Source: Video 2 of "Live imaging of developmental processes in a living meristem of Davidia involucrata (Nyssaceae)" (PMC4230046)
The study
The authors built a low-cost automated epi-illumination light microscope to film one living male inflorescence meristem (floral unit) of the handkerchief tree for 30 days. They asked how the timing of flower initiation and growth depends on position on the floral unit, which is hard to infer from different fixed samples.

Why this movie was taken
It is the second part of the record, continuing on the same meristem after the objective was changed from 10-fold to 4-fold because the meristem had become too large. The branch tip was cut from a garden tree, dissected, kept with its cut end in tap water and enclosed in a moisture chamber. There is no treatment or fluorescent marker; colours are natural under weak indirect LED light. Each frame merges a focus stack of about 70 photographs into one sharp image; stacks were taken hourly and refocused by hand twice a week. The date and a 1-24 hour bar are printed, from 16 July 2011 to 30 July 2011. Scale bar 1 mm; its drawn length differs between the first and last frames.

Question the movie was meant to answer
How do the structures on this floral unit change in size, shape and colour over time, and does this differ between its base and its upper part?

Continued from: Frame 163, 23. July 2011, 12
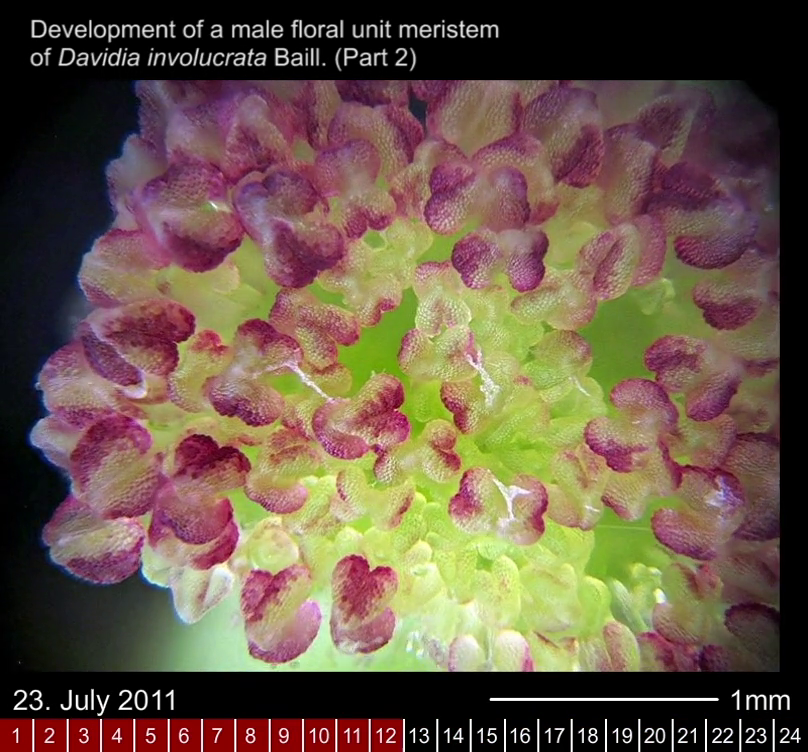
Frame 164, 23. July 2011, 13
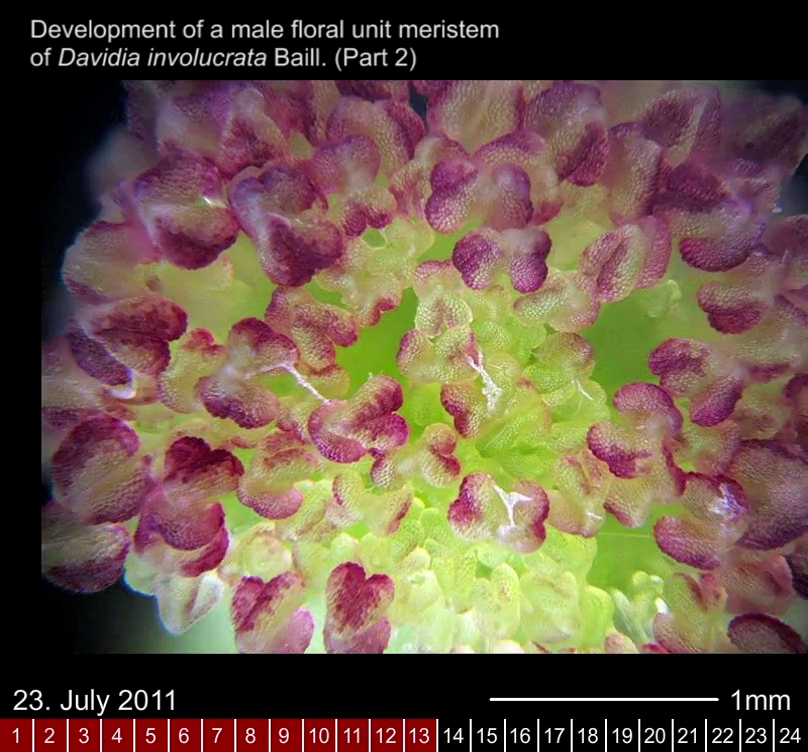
The floral unit shows no resolvable new step in this hour. The anthers keep their individual patterns of probable anthocyanin, down to the same edge bands and the same scattered dots on a small pale stamen of the lower face. Those dots are about the size of single surface cells, which supports pigmentation starting cell by cell before joining into bands. The stamens stay plump, so water supply still appears adequate.

The whole face appears nearly 3% larger, to the same degree at the centre and the rim. That is about ten times the recent hourly growth, and the view was reframed and probably refocused at the same time, so it is not a reliable sign of faster growth.

More stamens on one flank are now in view, including a broad anther roughly half a millimetre long with dark margins and a fainter face. Even large anthers there are thus not uniformly pigmented. White strands on several anthers have not visibly extended; dried secretion is possible, but one hour cannot exclude fungal threads.

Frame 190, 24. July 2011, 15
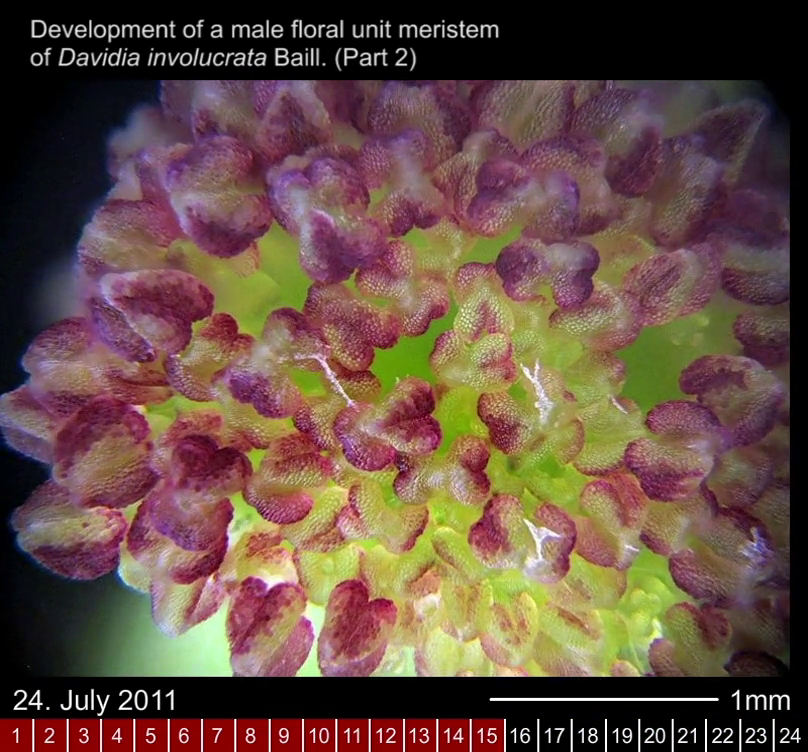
The youngest stamens on the lower face and at the base have now entered the maturation programme. The glassy basal stamen, nearly colourless yesterday, gains pink streaks along its lobes overnight and is distinctly tinted and less translucent by afternoon. A pale rounded neighbour develops a reddish cap, and several pale lower-face heads acquire blotches. This strongly supports delay rather than arrest at the base.

In the heart-shaped basal anther, isolated dark cells appear ahead of the coloured band and the patch extends toward them, so surface cells probably switch on anthocyanin synthesis individually. Its lobes also widen by about a tenth. Large left-flank anthers keep pale centres, so full coverage is not simply a matter of time.

Flowers separate by only about 5–7% in 26 hours: axis expansion is slowing while young anthers still swell. Upper anthers look more violet, but dim lighting there makes this unreliable. One white strand on the left flank vanishes overnight and others do not spread, favouring secretion over fungus.

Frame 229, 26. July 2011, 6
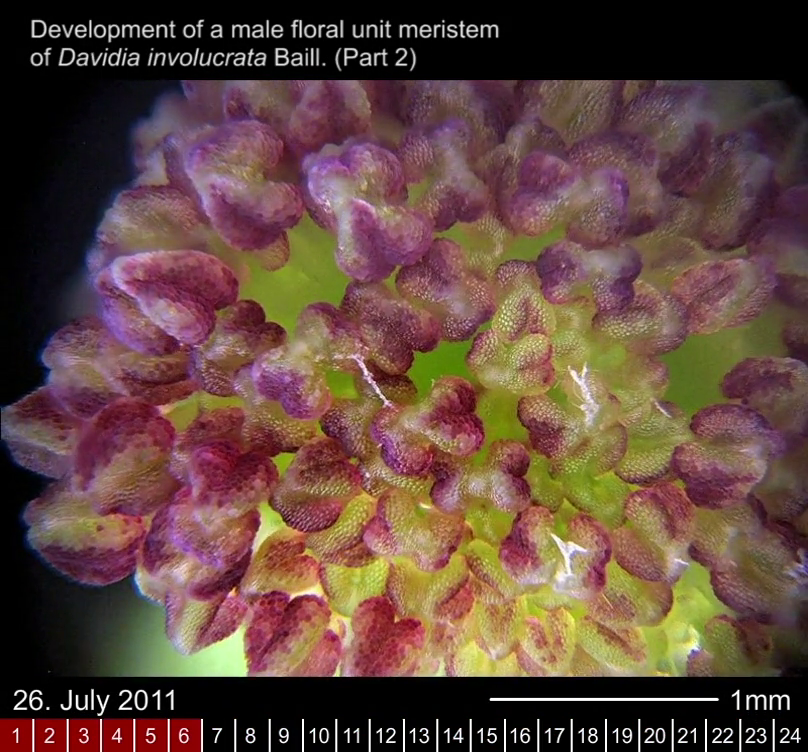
The floral unit is now shifting from expanding as a whole to filling out individual anthers. Flowers on opposite flanks separate by only about 5% in 39 hours, 0.13% per hour against 0.2% before, so axis expansion keeps slowing. Several upper-left anthers meanwhile broaden by about 10–15%, and their lobes round out on either side of a clear cleft. Their inner tissues are probably enlarging as the pollen sacs develop, though slight turning may add to the apparent width. One basal heart-shaped anther widens by about a tenth, while its neighbour hardly changes, so swelling follows each stamen's own stage.

Pigmentation approaches a plateau. The reddened share of the upper head stays about the same, while lower-face heads gain broader edge patches and small basal stamens deepen their streaks, though some remain yellow-green. One large left-flank anther fills in its pale centre while a lower one stays pale. The overall dulling follows dimmer lighting and is not reliable evidence of pigment loss.

From 25 July fine threads appear beside a white strand near the middle of the face and lengthen toward neighbouring anthers. The strand itself may be dried secretion, but new, extending threads suggest a fungus growing on the cut head. The organs remain plump.

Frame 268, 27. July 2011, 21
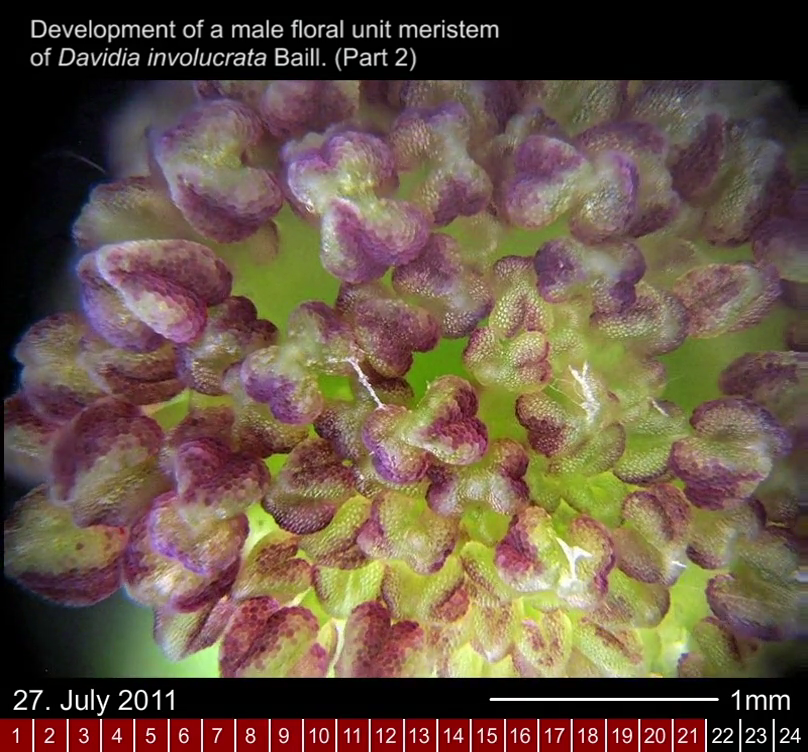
The anthers keep swelling, but their pigment is now retreating. Flowers on opposite flanks separate by only about 3–4% in 39 hours, so axis expansion slows further, while some flank anthers gain up to roughly a tenth in girth.

The reddened share of the head falls by nearly a third, in the upper and lower parts alike, even when judged against the white strands, so changed lighting is not the whole cause. Pale yellow-green centres widen on flank anthers, and in a basal heart-shaped anther an almost continuous patch breaks into separate dark cells with paler ones between. Stretching surface cells dilute their vacuolar anthocyanin, but growth this small cannot account for so large a loss. Breakdown, or failure to replace the pigment in a cut twig short of sugar, probably contributes; in cut orchids, anthocyanin can be degraded within a day of ethylene exposure, well before wilting (PMC6696881). I therefore correct my view that fuller coverage is only a matter of time.

Small basal stamens change little, and no anther opens. More threads now reach from the central white strand to its neighbours. Another emerges beyond the upper rim on the afternoon of 27 July and lengthens to about 0.3 mm by evening, and a fainter one starts over bare axis near the right flank. This outward growth points to fungal hyphae rather than loose fibres.

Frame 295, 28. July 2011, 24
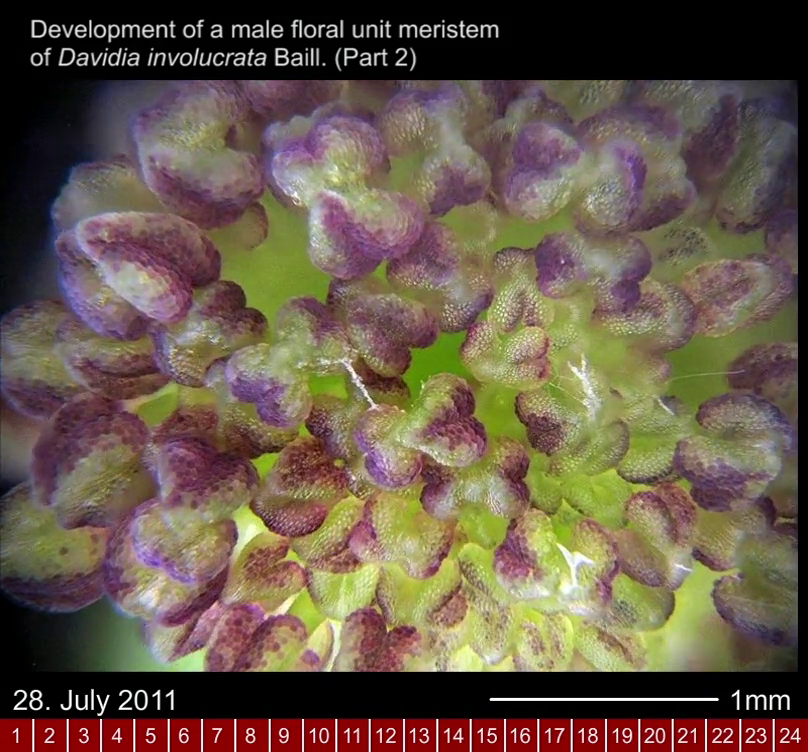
The floral unit is still growing slowly, mostly by filling out anthers that already exist. Across the face, flowers separate by only about 3–5% in 27 hours. Several upper-left anthers thicken by 5–10% and move outward, exposing more bare axis, so the axis still contributes locally.

Pigment is diverging between stamens. On a large, lower left-flank anther, the dark margin breaks into scattered cells around a wider pale face, which fits stretching and pigment loss together. Meanwhile a mid-face anther turns gradually red-brown over most of its lobes, and small basal heads keep their streaks. The reddened share of the head falls only slightly further, so the retreat has slowed and is uneven, which weakens sugar shortage as its sole cause. The red-brown tone could also be early tissue damage.

A fungus is now the likeliest source of the threads. The one over bare axis near the right flank lengthens from a short stub, reaches the next anther by mid-morning and passes about 0.1 mm over it by noon: the end advances while the base stays put, as in hyphal tip growth. Threads beside the central white strand cross and appear to branch. The rim thread fades from view by the end, perhaps out of focus. Toward midnight a few dark specks appear on pale lower-face tissue. No anther opens.

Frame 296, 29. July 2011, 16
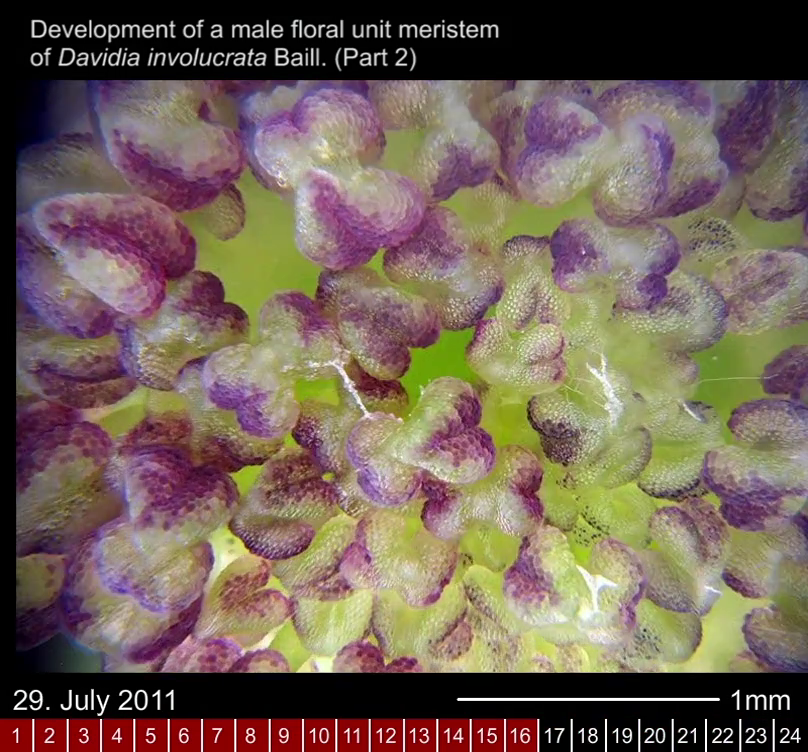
The floral unit shows no resolvable expansion in these 16 hours; what continues is change within the surface cells of existing anthers. Flowers look about 12% farther apart, but the scale bar is also about 15% longer, so the rescaled view accounts for the apparent growth. Axis expansion has therefore probably nearly stopped, in line with its earlier slowing.

Near-black, cell-sized dots are now distinct on pale lower-face tissue, on a basal stamen and on an anther beside the central white strand, where only a few faint specks or a red-brown patch showed before. Sharper, brighter imaging enhances them, but it does not readily explain dark and pale cells side by side. Several anthers also show wider pale areas, with pigment confined to lobe margins or scattered single cells. With little measurable swelling, stretching alone is a weak explanation: some cells may be degrading anthocyanin, while the dark ones may be oxidising their phenolics or dying.

The red-brown mid-face anther is paler between its lobes and still plump. The thread over the axis is unbranched where visible, but those beside the central strand form a small, apparently branched network reaching two neighbouring anthers, as fungal hyphae would. Cell damage by the fungus is therefore a possible cause of the dark dots. No anther opens.

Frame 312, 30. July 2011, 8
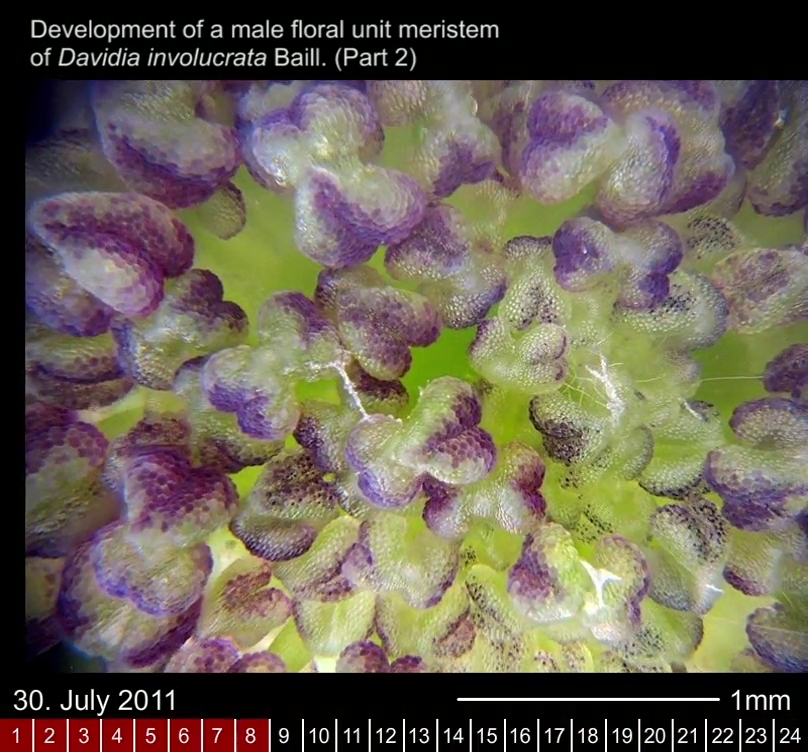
The floral unit has stopped growing measurably, but its surface cells are changing quickly. At an unchanged scale, flowers separate by less than about 1% in 16 hours. Near-black, cell-sized dots spread to more stamens: a lower-right anther and a red-brown lower-left one both become sharply speckled between about 20 hours and midnight, then change little. A small central anther loses most of its pink.

Across the head the remaining pigment shifts from magenta toward violet and the reddened area shrinks by about a fifth to a quarter, while the white strands keep their tone, so lighting is not the cause. Flower anthocyanins change colour with vacuolar pH (PMC7820715), so rising pH in ageing cells is a plausible reason; altered co-pigments or oxidation could contribute. Nearby basal heads keep reddish patches, so cells differ in how far this has gone.

Without swelling, stretching cannot explain this mosaic, so I drop it as the main cause here. Ageing or death of surface cells in the cut twig is at least as plausible as late maturation. The threads around the central strand extend further, so fungal damage could contribute, although speckled anthers also lie well away from any visible thread. The organs remain plump and no anther opens.

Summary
The floral unit is a head of petal-less male flowers whose stamens enlarge and differentiate while the green axis expands beneath them, probably mainly by water-driven cell expansion with some division. From 16 July to the morning of 20 July, the head widens from about 2.1 to 3.1 mm, at 0.4–0.5% per hour. Translucent outgrowths become lobed anthers, with pale filaments visible on some. No new primordia are evident.

Reddish pigment, probably anthocyanin in surface cells, first appears in upper rim anthers from the evening of 19 July. It spreads inward and to the base by 21–24 July, usually from lobe edges. Expansion slows steadily, to about 0.25% per hour on 22 July and 0.1% by 27 July, while some anthers keep swelling.

Pigment coverage is greatest around 25 July, then falls by about a third during 26–27 July in upper and lower parts alike. By 29–30 July growth is barely measurable, near-black cells speckle several anthers, and the remaining pigment turns violet. Fine threads that first appear on 25 July lengthen and seem to branch, so a fungus probably grows on the head. No anther opens, so maturation, decline of the cut twig and fungal damage cannot be separated.

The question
The movie answers the question partly. Stamens enlarge from mostly 0.1–0.2 mm outgrowths to lobed anthers, the largest about 0.6–0.7 mm long, and turn from glassy or pale green to red-violet. Upper rim anthers colour first (20 July, 8), while many inner and basal ones are still pale on 22 July, 14. Most basal stamens then in view are tinted by 24–26 July, so the base is delayed rather than arrested. Neighbours also differ, so position is only part of the timing.

Growth by position differs mainly at the start: over the first 39 hours flowers spread by about 20% at the top and flanks, but only 10% at the base and 13% on the central face. Later the regions grow more alike. Basal organs start smaller, but reframing crops the base and the top, successive stacks vary in scale by up to 2–3%, and a liquid drop blurs the lower face on 22–23 July. Primordium initiation was not seen in this part; the first part shows primordia covering the upper dome while a basal strip is still bare, which also fits a late base. The late pigment changes may reflect excision.

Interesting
Anthocyanin appears first at the outer lobe edges of both large and small anthers, with scattered cells colouring ahead of the main band. This suggests an anther-intrinsic pattern with cell-by-cell activation. I am fairly confident of the pattern, less of its cause. Shading single anthers, and in situ hybridisation for anthocyanin genes alongside sections for pollen stage, would test it.

Near-black cells beside pale ones are distinct by 29 July and spread by 30 July without measurable swelling. They could mean maturation, ageing or cell death. Extending threads connect a white strand to nearby speckled anthers, so fungal damage is possible, though other speckled anthers lie farther away. I am confident of the mosaic and fairly confident that the threads are hyphae, unsure of the link. Viability and fungal stains, and comparison with attached twigs, would help.

Pigment shifts from magenta to violet on 28–30 July, most clearly in the last 16 hours, when white strands on the same head keep their tone. Rising vacuolar pH or co-pigmentation could cause it. I am fairly confident of the shift in these final hours, less of earlier colour comparisons because lighting changed. Vacuolar pH and pigment measurements would test it.

